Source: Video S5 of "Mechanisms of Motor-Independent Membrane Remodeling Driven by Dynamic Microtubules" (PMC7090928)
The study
The authors mix purified components in a cell-free assay: giant unilamellar vesicles (GUVs, mainly POPC lipid), microtubules of porcine brain tubulin growing from stabilised seeds fixed to the glass, and His-GFP-MTLS, an engineered dimeric protein that attaches to the vesicle lipids through its His tag and can bind microtubules and EB proteins. They ask how membranes and dynamic microtubules, which can both grow and shorten, interact without motor proteins.

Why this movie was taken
To follow vesicle membrane in contact with a dynamic microtubule. Left panel: membrane (Rh-PE, red) and His-GFP-MTLS (green; overlap looks yellow). Right panel: the same field, microtubules labelled with SiR-tubulin (shown in grey). No motor is listed; the matching figure panel used 15 nM His-GFP-MTLS without EB3, which probably applies here. TIRF microscopy, channels taken one after another, one set every 3 s; the printed clock runs from 0 to 21 s. Some frames are repeated. Scale bar 2 µm.

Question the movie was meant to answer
What do the vesicle membrane and His-GFP-MTLS do where a microtubule contacts the vesicle, and how does this relate to what the microtubule does?

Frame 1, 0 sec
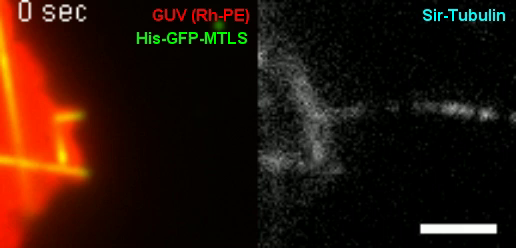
This is a motor-free system in which a lipid bilayer can hold a microtubule only through His-GFP-MTLS. Its His tag anchors the dimer in the fluid membrane, where it can diffuse, while its MTLS part binds the microtubule. Each bond is probably weak and short-lived, but many together could make an adhesion that both holds and slides. Microtubules grow by adding tubulin and can abruptly switch to shortening, so the test is whether such a contact lets membrane spread along a shaft, follow a growing end or be dragged by a shrinking one.

At the start, the vesicle already adheres to several microtubules. His-GFP-MTLS is concentrated into straight lines across the membrane, broadly matching filaments in the SiR-tubulin channel, as expected if microtubule binding traps the mobile linker. The vesicle rim is drawn outward where two of these lines reach it, and curves inward between them, suggesting that adhesion is working against membrane tension.

The upper microtubule is the telling one: it runs more than 4 µm beyond the vesicle, yet linker and membrane cover only about its first 0.8 µm outside the main rim. The linker therefore accumulates detectably where membrane supplies it, leaving bare shaft available. One frame cannot show whether either microtubule is growing or shrinking.

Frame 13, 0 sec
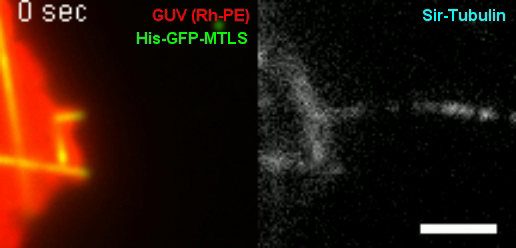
The system has not advanced: the clock still reads 0 s and the vesicle, linker lines and microtubules are the same exposure repeated. The stillness therefore says nothing about whether the adhesions are stable or whether the microtubule ends are paused.

The two contacts do offer different starting conditions. On the lower microtubule, membrane and His-GFP-MTLS reach about as far as the detectable tubulin, so membrane there may already sit at the filament's end and could advance only if tubulin is added. On the upper one, tubulin signal continues past the membrane tip, so membrane could spread along existing shaft without any growth. One caution on the earlier note: the SiR-tubulin signal there is patchy, with a gap a little beyond the tip, so a single continuous microtubule is likely but inferred; uneven labelling could explain the gap, as could two aligned filaments.

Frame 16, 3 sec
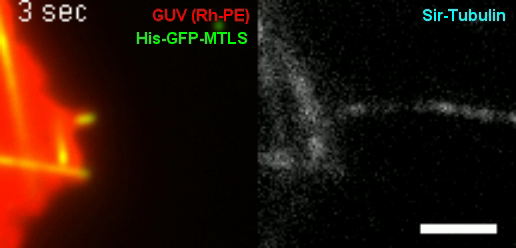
The upper microtubule appears to have shortened from its vesicle-side end, and the adhering membrane has moved with it, out along the remaining shaft. The inner end of its His-GFP-MTLS line has moved outward by 0.5–0.6 µm, and tubulin signal there has faded where it met the vesicle. Roughly 10–12 µm/min fits depolymerisation, although free ends of brain microtubules shortened at about 40 µm/min in another assay (PMC4933209), so the adhesion may be braking this end. The membrane tip advanced about 0.3 µm, drawing the rim into a point and shortening the linker patch.

As tubulin leaves, linkers at that end lose their sites, while others can probably rebind further along; a sliding adhesion would then follow the retreating end and pull the membrane without a motor. Outward-curling protofilaments might also push. With one interval and patchy tubulin, I cannot exclude detachment or filament sliding.

The long linker line that crosses the lower microtubule has also dimmed, and its faint end beyond the crossing has drawn back by about half a micrometre. That filament may be shortening too, or lifting out of the TIRF field. The lower contact barely moved, so the whole vesicle is not drifting.

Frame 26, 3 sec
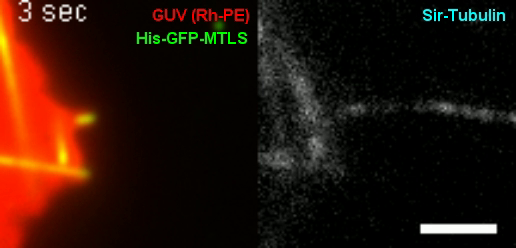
The system has not advanced: this is the same 3 s exposure repeated, so it cannot show whether the upper microtubule is still shortening or whether the membrane has stalled there.

The held state does show how the load is arranged. At the upper contact, His-GFP-MTLS is confined to a patch about 0.5 µm long at the apex of the drawn-out rim, so membrane tension is probably borne by the linkers on that short stretch. The membrane signal falls steeply along the patch, from near the level of the vesicle body at its inner end to less than half of it at the outer end, as expected if the bilayer narrows to a thin protrusion there.

The channels were taken in sequence, and an end moving at the estimated rate covers up to half a micrometre in 3 s. The exact position of linker relative to microtubule end is therefore uncertain. If shortening is pulling, the whole patch should next move outward without lengthening; if membrane is simply spreading, its inner end should stay put.

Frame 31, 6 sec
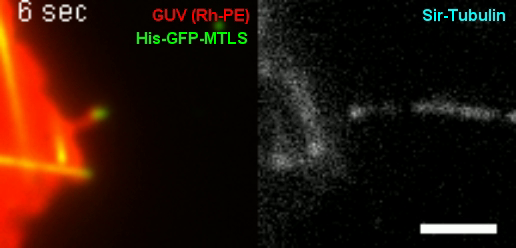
The shrinking microtubule is now drawing a membrane tube out of the vesicle. The whole His-GFP-MTLS patch moved about 0.4 µm outward without lengthening, roughly 7–8 µm/min, as predicted for pulling rather than spreading. Behind it trails a narrow Rh-PE neck with little linker and no detectable tubulin, so this bilayer apparently spans open space, held only at its tip.

The linker now coincides with the near end of the tubulin signal, which has also retreated. Farther along, the tubulin pattern stays put, weakening the filament-sliding explanation, although the gap leaves a separate short fragment possible. The patch lost about a quarter to a third of its linker signal while the lower contact kept its brightness, so some dimers losing sites at the disassembling end probably rebind just ahead and others escape into the membrane. What remains still outweighs tension. Pushing by curling protofilaments remains possible.

The neck runs obliquely toward the filament, perhaps because the rim holds its base while the end moves away. The lower contact is almost unchanged, so the extension is local. The crossing linker line's faint outer stretch has meanwhile all but disappeared, consistent with a second filament shortening or leaving the TIRF field.

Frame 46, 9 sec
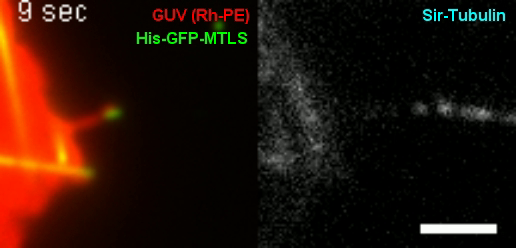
The membrane tube keeps lengthening as the microtubule disassembles toward its distant part. The His-GFP-MTLS patch moved another 0.35–0.4 µm outward, about 7–8 µm/min, still roughly 0.45 µm long, and the Rh-PE tube behind it now spans nearly 1 µm. The bright tubulin spot under the patch at 6 s has gone; only a faint stretch remains, starting near the patch's new position. The distant shaft has not moved outward, further weakening filament sliding.

The near-constant speed fits known tube mechanics: once a tube has formed, lipid flows in from the vesicle and the pulling force hardly rises with length. The patch stayed compact and dimmed only about another tenth, much less than in the previous interval, so most linkers are probably now handed along the retreating end while a few are lost.

The weak tubulin leaves the exact end uncertain, but a tube this taut should recoil if its tip were free, so some lattice probably still holds it. The lower contact's tip has edged outward by less than 0.1 µm since 3 s, too little to call growth.

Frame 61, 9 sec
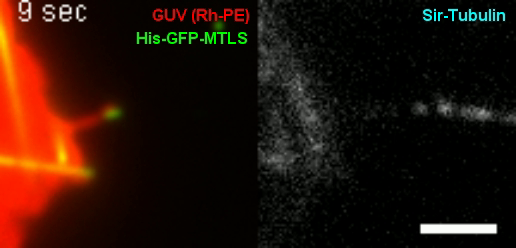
The system has not advanced: this is the same 9 s exposure repeated, so it does not show that the tube has stalled or that the microtubule has paused.

The held state does separate the roles of lipid and linker. The tube's shaft is Rh-PE with little detectable His-GFP-MTLS, while the linker is concentrated at the outer tip, slightly ahead of most of the membrane signal. The nearly stationary lower contact also ends in linker-rich, membrane-poor signal, so motion between sequential exposures is unlikely to be the whole explanation. Microtubule binding probably enriches the dimer at the tip, while unbound linker stays dilute in the tube.

The next stretch offers a test. Brightly labelled tubulin begins roughly 0.9 µm ahead of the patch, about 7 s away at the recent speed. If the patch is following a disassembling end, it should cross the faint stretch as that tubulin disappears. The bright segment is less decisive: microtubules here grow from stabilised seeds fixed to the glass, and if the segment is partly seed, disassembly should stop there. If the faint stretch is really a gap, the tube should stop or recoil before that.

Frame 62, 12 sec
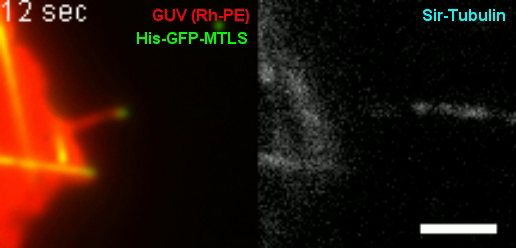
The tube is still being drawn out, but more slowly, and its grip on the microtubule has weakened. The His-GFP-MTLS patch advanced about 0.24 µm, nearly 5 µm/min, and the Rh-PE tube behind it now exceeds 1 µm with no sign of recoil. The patch's inner edge moved farther than its outer edge, so it shortened to about 0.35 µm, and it lost more than a third of its signal while the lower contact stayed bright. Many dimers losing sites at the disassembling end are therefore probably escaping into the membrane rather than rebinding ahead, although tilting of the end out of the TIRF field could also dim it.

Faint tubulin lies under and just ahead of the patch while the brighter shaft stays put. That supports weakly labelled lattice rather than an empty gap. The faint signal also begins about 0.2–0.3 µm behind the patch, where it has hardly moved since 9 s, so tubulin no longer places the microtubule end at the patch. Slower disassembly, perhaps under load, could explain the slowing, but one interval cannot separate this from normal variation. The bright segment is still about 0.7 µm ahead. The lower contact shows no clear change.

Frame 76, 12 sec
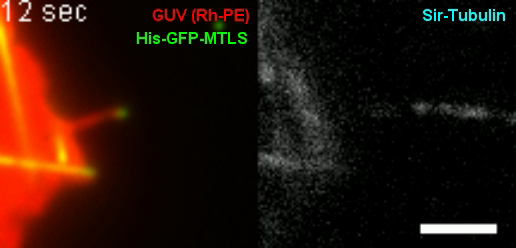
The system has not advanced: this is the same 12 s exposure repeated, so it does not show that the tube has stalled or that the shrinking microtubule has paused.

The held state does show how the tube is held. Its Rh-PE shaft leaves the vesicle rim obliquely and nearly straight, then over the last third of a micrometre turns to run almost parallel to the microtubule, ending in the His-GFP-MTLS patch. A tube pulled taut between the rim and one point should be straight, so its outer part may lie along remaining lattice, or the microtubule end may have moved between exposures. For motor-pulled tubes from similar vesicles, the required force was estimated at about 1–20 pN, depending on membrane tension (PMC4557341). Weak linkers would therefore probably have to share the load.

That makes the smaller, dimmer patch important, but at about 0.35 µm it is nearing the optical resolution limit, so brightness becomes the better guide to further loss. If linkers keep escaping, the patch should dim and the tube eventually snap back; if rebinding balances loss, it should keep advancing at steady brightness.

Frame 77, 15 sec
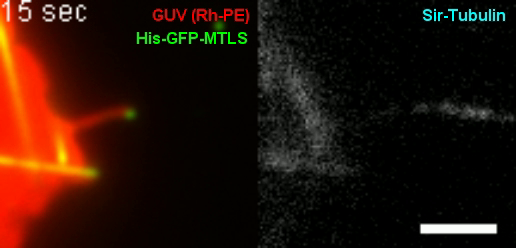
The tube is still being drawn out, at the slower pace and now without clear further loss of grip. The His-GFP-MTLS patch advanced another 0.2–0.25 µm, about 4–5 µm/min, so the slowing seen at 12 s has lasted a second interval. The patch shortened slightly, close to the resolution limit, but did not dim, which favours rebinding balancing loss over this interval.

The Rh-PE tube again bends near its tip, and its outer half micrometre runs almost parallel to the microtubule. Faint tubulin underlies that stretch, reaching 0.3–0.4 µm behind the patch. Its inner limit has moved only about 0.1 µm since 9 s, while the patch advanced nearly 0.5 µm. Membrane sliding along remaining lattice therefore cannot be excluded for this stage, although a flexible end displaced between sequential exposures could also give this picture.

The faint tubulin has dimmed further, which could mean disassembly or bleaching. The bright segment's near spot also dimmed, though it lies roughly 0.5 µm ahead of the patch, so flicker or bleaching is likelier than shortening there. The lower contact's tip edged outward by under 0.1 µm, too little alone to call growth.

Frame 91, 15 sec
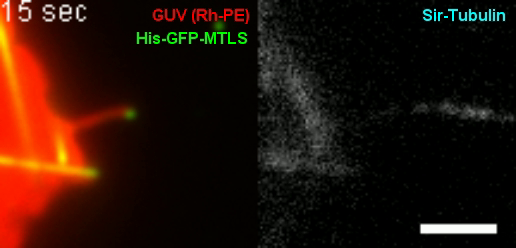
The system has not advanced: this is the same 15 s exposure repeated, so it does not show that the tube has stalled or that the microtubule has paused.

The held state leaves two readings of the bend. Faint tubulin signal extends 0.3–0.4 µm behind the His-GFP-MTLS patch, along the part of the Rh-PE tube that runs parallel to the shaft, so the outer tube could be lying along remaining lattice rather than trailing from a swinging end. The signal is faint but well above the surrounding noise. That stretch of membrane carries little linker, however, whereas the lower microtubule is decorated right out to its tip, and a tube lying along a microtubule in another of these experiments carries linker along its length, though with EB3 present. If lattice still lies there, its linkers have let go or moved on; alternatively, the end sits at the patch and the faint tubulin behind it was imaged before it was lost.

At the recent pace the patch would only just reach the bright segment by 21 s, so that encounter may not be seen.

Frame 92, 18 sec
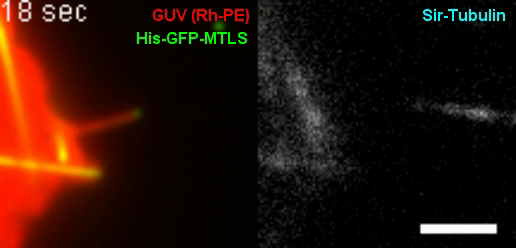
The tube is still being drawn out, but its hold on the microtubule is weakening and the lattice around its tip has disappeared. The His-GFP-MTLS patch advanced only about 0.16 µm, roughly 3 µm/min, and lost more than 40% of its signal, while the lower contact's linker stayed bright, so general bleaching is unlikely. Its shaft shows slightly more linker than before, as expected if dimers released at the tip spread back along the tube. The balance between loss and rebinding seen at 15 s has therefore probably ended, although the end tilting out of the TIRF field could also dim the patch.

The faint tubulin is now undetectable not only behind the patch but also beneath and ahead of it, about 0.75 µm of weakly labelled lattice gone in one interval. That needs about 15 µm/min, well below the 40 µm/min reported for free brain microtubules (PMC4933209), so the end may have run past the linkers. Bleaching or tilting of dim lattice could look the same.

The Rh-PE tube has straightened without recoiling, so something still held its tip when the membrane was imaged. The bright segment still lies ahead. The lower contact's tip edged outward again by under 0.1 µm; slow microtubule growth carrying membrane is possible, but tubulin there is too dim to exclude spreading.

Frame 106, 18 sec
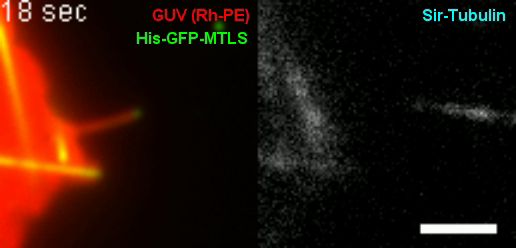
The system has not advanced: this is the same 18 s exposure repeated, so it does not show that the tube has stalled or that the dimmer His-GFP-MTLS patch is holding steady.

The held state leaves the tube's anchor unexplained by tubulin. None is detectable beneath the patch or for roughly 0.5 µm ahead of it, so the signal does not place the microtubule end at the patch. The straight, unrecoiled tube still implies that something held its tip, perhaps lattice too dim to see. Alternatively, tubulin may have been imaged after the membrane, catching an end that had already retreated past the patch. At the patch's own 3 µm/min that would cover under 0.2 µm of the gap, but an end shortening freely could cross all of it in the time between exposures.

The patch also lies slightly off the line of the visible shaft, toward the tube's base, as expected if tension bends a flexible end, although small channel misalignment could contribute. A lost anchor should give recoil by 21 s, and a surviving one further advance or a stall.

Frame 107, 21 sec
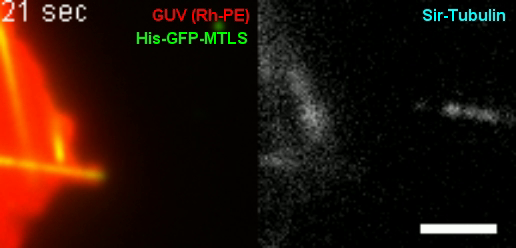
The membrane tube has let go and recoiled into the vesicle, so its linkers finally lost the contest with membrane tension. Its roughly 1.6 µm of bilayer vanished within one 3 s interval, at least 30 µm/min against 3–5 µm/min during the later extension. A small bulge marks its former base, and no His-GFP-MTLS remains at the old tip. Beside the bulge, the short inner linker line has brightened and extended by about 0.2–0.3 µm, so returning membrane and linker are probably settling onto the neighbouring microtubule.

The recoil shows that the tube was under tension and attached at its tip. Following the patch's dimming and the disappearance of tubulin around it, two causes fit: too few dimers rebound ahead of the disassembling end to share the load, or a burst of shortening outran them. They could have acted together.

The bright tubulin segment largely persists, with a faint spot nearer the vesicle, so the tube failed about half a micrometre before reaching it. The segment could be stabilised seed or remaining lattice; the gap leaves the final microtubule end unlocated.

The lower contact held, and its tip and membrane edged outward by another 0.1 µm or so. Repeated small steps in the same direction make slow microtubule growth carrying membrane more plausible, but dim tubulin still cannot exclude spreading.

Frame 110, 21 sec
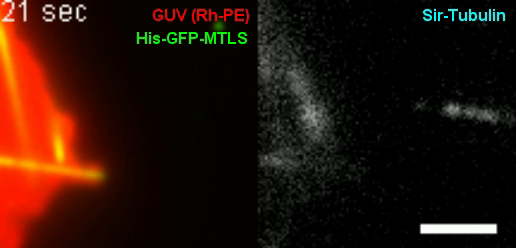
The system has not advanced: this is the same 21 s exposure repeated, so it does not show whether the bulge left by the tube is still relaxing.

The held state does localise the failure. His-GFP-MTLS remains concentrated in lines across the vesicle, including the newly extended short one beside the bulge near visible tubulin, so the linker in general can still bind membrane to microtubules. What gave way was probably the small group of dimers at one retreating end, where binding sites were disappearing under load. That neighbouring adhesion may also pin the bulge, an alternative to lipid simply still being reabsorbed.

Overall, the movie supports weak, mobile linkers letting a shrinking microtubule start a membrane tube, which reached about 1.6 µm without a motor before tension won. It is one event. The tubulin end and the linker patch coincide clearly only at 6 s, with the end later inferred from dim tubulin, and the movie does not distinguish biased rebinding from pushing by curling protofilaments.

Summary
In this motor-free system, His-GFP-MTLS anchors to fluid membrane and binds microtubules through bonds that are probably weak and renewable. At 0 s the linker already lay in lines where membrane touched microtubules. By 3 s the upper microtubule appeared to lose lattice at its vesicle-side end, and the adhering membrane moved outward; a second linker line also drew back. At 6 s the linker patch, coinciding with the near tubulin end, had drawn out a linker-poor lipid tube. The patch moved at about 7–8 µm/min until 9 s, at 4–5 µm/min until 15 s, then at about 3 µm/min, while the visible distant shaft stayed in place. It lost linker in steps, mainly by 6, 12 and 18 s. The tube reached roughly 1.6 µm by 18 s, when faint tubulin around its tip had disappeared. By 21 s it had recoiled, leaving a bulge beside a lengthened neighbouring linker line, so tension had outlasted the grip. Meanwhile the lower contact's tip crept outward by nearly 0.4 µm in total, mostly after 6 s.

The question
The movie answers this partly. His-GFP-MTLS concentrates where membrane meets microtubule, and a compact linker patch leads a membrane tube outward as the microtubule apparently shortens away from the vesicle. The 0 to 6 s frames show this best: near-side tubulin is lost, the patch sits at the new end, and the distant shaft does not slide. At 12 and 15 s extension continues, but faint tubulin also reaches behind the patch and the outer tube runs parallel to it, so sliding along remaining lattice is possible then. At 18 s no tubulin is detected near the patch, and the 21 s frame shows detachment and recoil. The likely mechanism is linkers rebinding ahead of the retreating end, but pushing by curling protofilaments is not excluded. This is one event without a linker-free control.

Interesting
1. Tube extension was slow and slowed further, from about 7–8 to 3 µm/min, whereas free brain microtubules shortened at about 40 µm/min in another assay (PMC4933209). Linker friction and membrane load might brake disassembly, or the lattice and conditions might differ. Confidence is low from one tube. Varying vesicle tension and linker density while tracking well-labelled microtubule ends would test this.

2. The linker patch lost most of its signal before release, while the lower contact stayed bright, and faint tubulin around the tip vanished in the last interval before recoil. Release may follow when too few dimers share the load, or when the end suddenly outruns them; the end tilting out of the TIRF field could also dim the patch. I am confident in the dimming, less in its cause. Faster, simultaneous imaging with calibrated GFP counts across many tubes would separate gradual loss from a burst of shortening.

3. The lower contact advanced at about 1.2 µm/min after 3 s while the upper tube was pulled out and lost. The vesicle may follow a growing and a shrinking microtubule at once, or membrane may be spreading along existing shaft. The advance is fairly clear, its cause uncertain. Brighter tubulin labelling, and comparison with stabilised, non-growing microtubules, would separate these.

